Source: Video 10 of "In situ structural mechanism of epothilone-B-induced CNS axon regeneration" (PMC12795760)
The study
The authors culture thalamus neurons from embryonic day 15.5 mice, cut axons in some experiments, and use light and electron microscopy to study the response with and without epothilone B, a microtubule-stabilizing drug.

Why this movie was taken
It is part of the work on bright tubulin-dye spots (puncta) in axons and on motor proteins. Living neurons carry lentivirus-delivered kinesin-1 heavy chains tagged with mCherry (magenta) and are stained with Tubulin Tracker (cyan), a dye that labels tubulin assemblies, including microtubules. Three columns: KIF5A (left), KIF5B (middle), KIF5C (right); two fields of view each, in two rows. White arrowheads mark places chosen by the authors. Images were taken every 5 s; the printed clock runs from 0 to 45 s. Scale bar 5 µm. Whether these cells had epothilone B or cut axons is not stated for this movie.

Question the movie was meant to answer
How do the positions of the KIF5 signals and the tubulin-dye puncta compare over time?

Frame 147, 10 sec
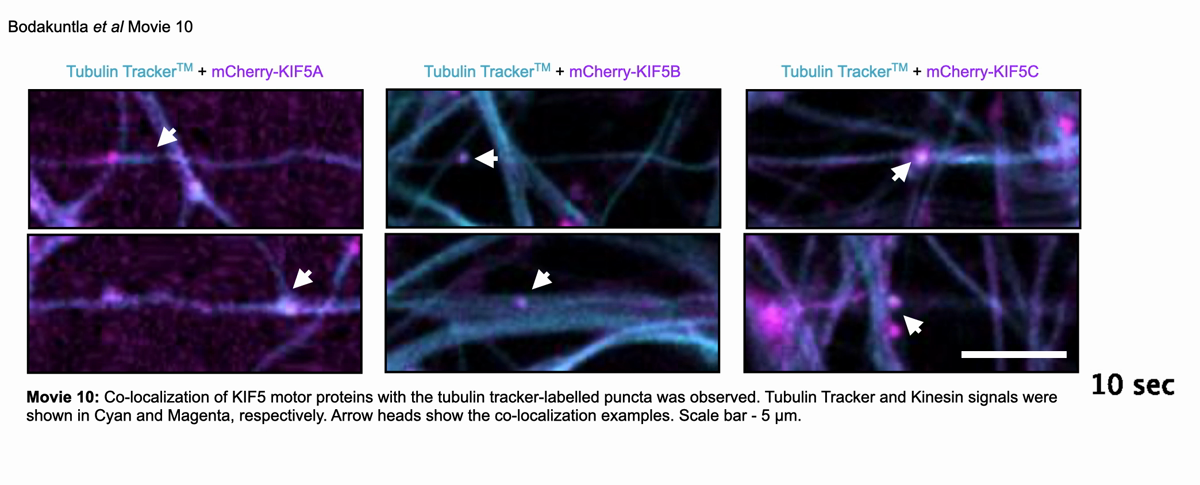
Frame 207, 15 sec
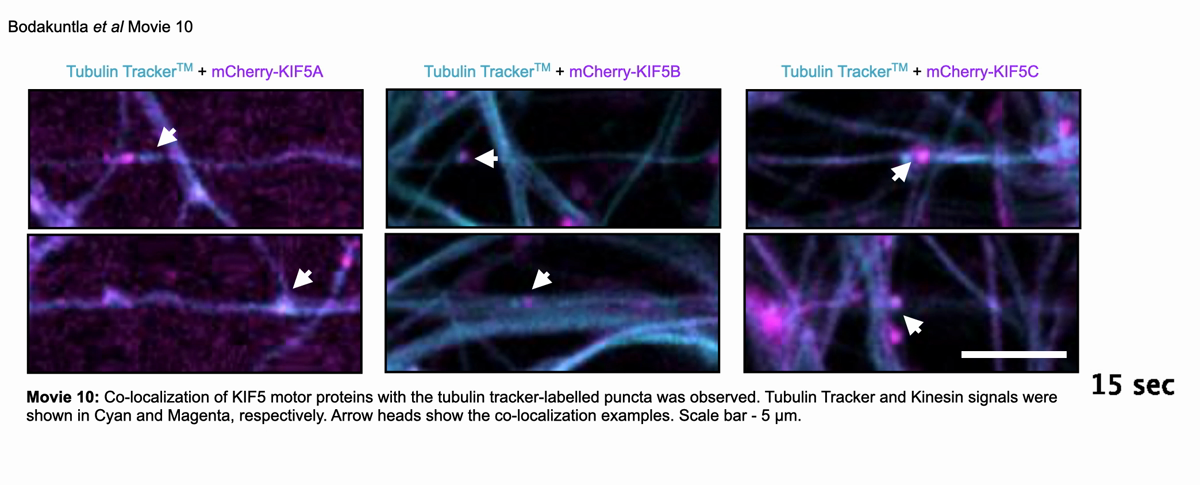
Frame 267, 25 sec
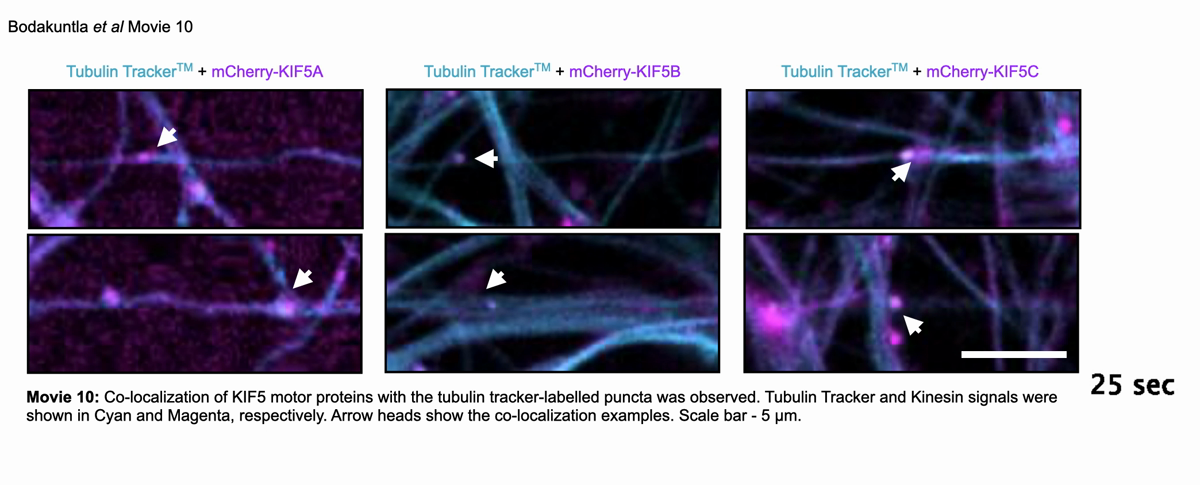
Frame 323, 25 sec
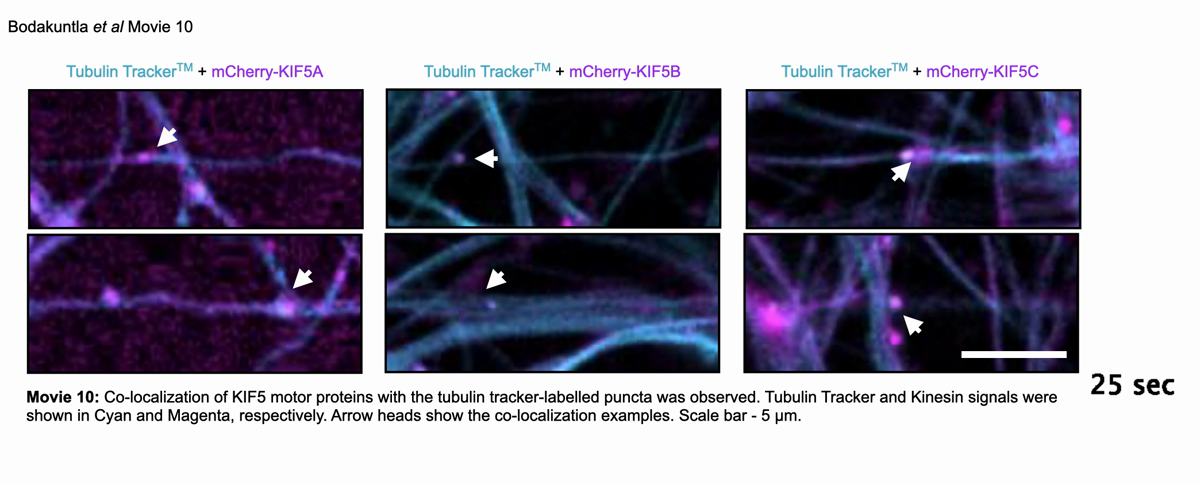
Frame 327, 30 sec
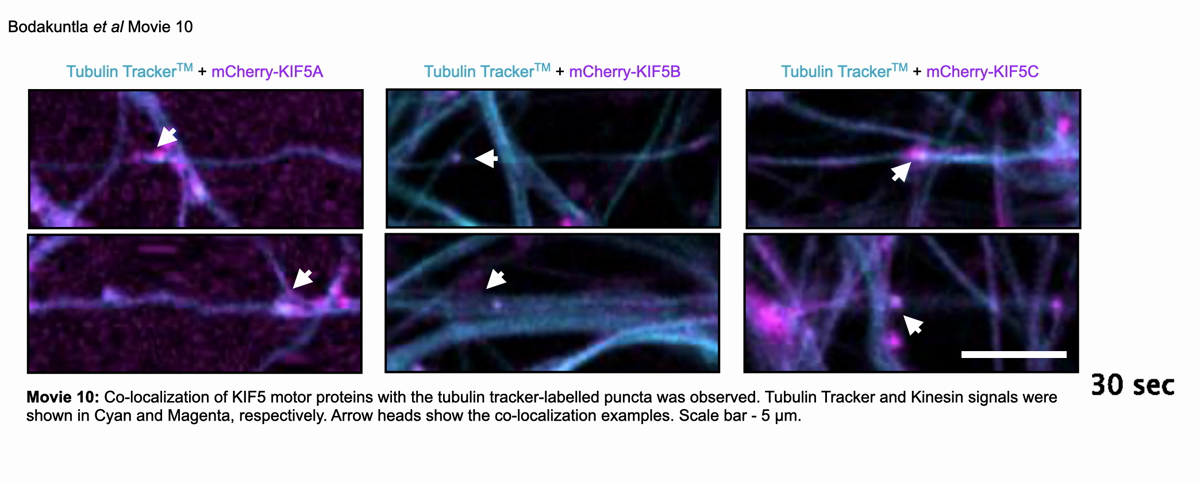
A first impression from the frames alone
Tubulin-dye stretch runs ahead of the KIF5A spot by more than the motor covers in the next 5 s. Seen: at the 15 s exposure the dye stretch is centred about 1.2 µm ahead of the KIF5A spot, but by the next exposure the motor has moved only about 0.8 µm, so the dye already lay beyond where the motor would be 5 s later. The lead persists through the slow phase and the two overlap once the cargo halts (30-35 s). Inference: a fixed delay between the two colours should give a lead proportional to speed. It cannot easily explain a lead this large before a slow step, unless the cargo ran forward and stepped back between exposures. This favours a real polarised object, such as a short microtubule or tubulin assembly with KIF5A concentrated at its rear. Pushing, trailing attachment and a separate dye-rich cargo ahead all remain possible.

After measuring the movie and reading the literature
Dye ahead of motor: timing probable, not proven
In one axon a streak of tubulin dye appears ahead of the motor protein KIF5A, but a KIF5C spot in the same movie shows an equally large lead that vanishes by the next exposure, so slightly different recording times for the two colours are the likelier cause and a microtubule with its motor at the rear is not shown.

Two tests that would decide this cannot be run: simultaneous two-colour imaging, and reversal of the channel order. The paper gives a 5 s interval but not which colour was taken first. What follows separates what is seen from the likely cause.

Seen. A KIF5A spot enters a thin axon, runs about 3.5 µm in 5 s, creeps forward 0.7-0.8 µm per exposure, and stops beside a crossing neurite. A dye streak lies ahead of it. The streak is absent before the motor arrives and gone from its rear part afterwards, so it moves. The dye centroid leads by 0.97 µm at 15 s and the next motor step is 0.73 µm. A lead clearly larger than the next step is therefore present at 1 of 4 moving exposures of 1 cargo. At 20 s the two are equal, at 25 s the neurite interferes, and at 10 s the lead is only a third of the step.

The first reader argued that a channel delay cannot easily give such a lead. One KIF5C punctum speaks against this. Its colours coincide at 5-15 s, the dye is 17 px to the left at 20 s, and both are together there at 25 s; lead over next step is 1.14. At 30 s it goes back and the dye is ahead on the other side, but this is one reversal of one punctum, with leftover magenta nearby. One KIF5B punctum shows the dye ahead leftward before its largest jump. I therefore favour KIF5 first, dye second, with stop-and-go cargo (about 65%).

The evidence is mixed. Over 19 intervals with a clear motor step in five tracked objects, the dye leads in the coming direction in 6, lies opposite in 2, and is indistinguishable in 11. Several steps, including a 19 px KIF5B step, have no lead before them. A delay can accommodate this only if those moves came after the dye was recorded. In the target axon, three successive ratios of 1.0-1.3 also require run-and-pause motion. A train of cargoes or a flexible organelle is a serious rival: a second KIF5A spot trails by about 20 px.

A rigid object with KIF5A at its rear should keep its offset after stopping; here it is gone at 30 s. This reading is not excluded, but it rests on one cargo. The lower KIF5A panel is the same recording rotated, so it adds no second case.

The paper reports colocalisation only, and the two related figures opened do not plot KIF5. The nearest paper opened, PMC5703968, already proposes kinesin-linked short microtubules. Only the rear position of the motor would be new, and it is not shown.

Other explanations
A. Tubulin object with KIF5A at its rear (about 10%). For: three exposures with lead about equal to or above the next step; dye about 1.1 µm wide at half maximum, plateau up to 1.9 µm, against about 0.65 µm for KIF5A; dye under and ahead of the motor. Against: lead gone at 30 s, although a rigid object should keep its offset when it stops; 1 KIF5C punctum shows the same excess without a lasting offset.

B. Train of cargoes or a long flexible organelle bunching at the crossing neurite (about 20%, may add to a delay). For: a second KIF5A spot trails by about 20 px at 20-30 s; two dye peaks at 20 s with similar spacing; overlap after the halt. Untested: no membrane marker and no faster imaging.

C. Stationary axon or crossing-neurite signal (about 5%). Against: absent at 0-10 s and gone from x 125-140 by 35 s. It does contaminate 25-30 s.

D. Channel misregistration: at most 1 px on each axis in all six panels; too small for a 15-25 px offset.

E. Compression, repeated frames, bleaching: each exposure is distinct and none predicts a direction-dependent 15-25 px shift (inference).

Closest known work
Nearest paper opened: PMC5703968 (passages). Short transportable microtubules, median 1 µm, co-migrate with dynein, LIS1, mNudC and alpha-synuclein in a proposed kinesin-1-dependent way; colours split and captured simultaneously. Same: mobile short tubulin structures linked to kinesin-1. Differs: DRG neurons, tagged tubulin, no motor-at-rear arrangement in the passages read. What would be left as new is only the rear position of KIF5A, and that is not shown here.
PMC10369933 (passages opened): kinesin-1 and RIC-7 at the leading end of anterograde mitochondria in C. elegans. Same: polarised motor on a moving axonal cargo. Differs: other cargo, and the motor is at the front.
PMC12795760 (source, opened): same movie, colocalisation only.
PMC5132087 (passages opened): KIF1A and BACE1 co-migration, visualised simultaneously; no tubulin and no offset in the passages read.
PMC4893161 and PMC9718525: opened by keyword; no comparable offset in the passages returned.
PMC4739764: seen in search, not opened; kinesin-1 microtubule sliding.
Searches for the channel-delay effect found no paper describing it for KIF5 and tubulin dye; that sequential channels displace moving spots is general imaging knowledge.

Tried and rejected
1. Lower KIF5A panel as an independent repeat: rejected. Rotating the upper panel by about 125° and scaling by 0.93 reproduces it. Mean-subtracted frames correlate at 0.55 (KIF5A) and 0.57 (dye) at matched times in 10 of 10 exposures on average, -0.06 at mismatched times, and at most 0.19 and 0.23 for 17 wrong rotations.
2. Static dye as the cause: rejected.
3. Misregistration: rejected.
4. One fixed delay with steady speed: does not fit (ratios from about 0 to 1.3).
5. KIF5A bulge at 10 s (dye 12 px ahead, both back at 15 s) as proof of a backstep: not used as proof. The bulge is not a single punctum and its colours differ by about 3-4.6 px in other exposures.
6. Integrated dye as a smear test: falls from 15254 at 15 s to 8247 at 40 s, but contaminated by the neurite and the median reference; not used.
7. Peak picking in KIF5C first locked onto the white arrow; repeated without it. The 40 s and 45 s KIF5C rows pick different or unclear objects and are not used.

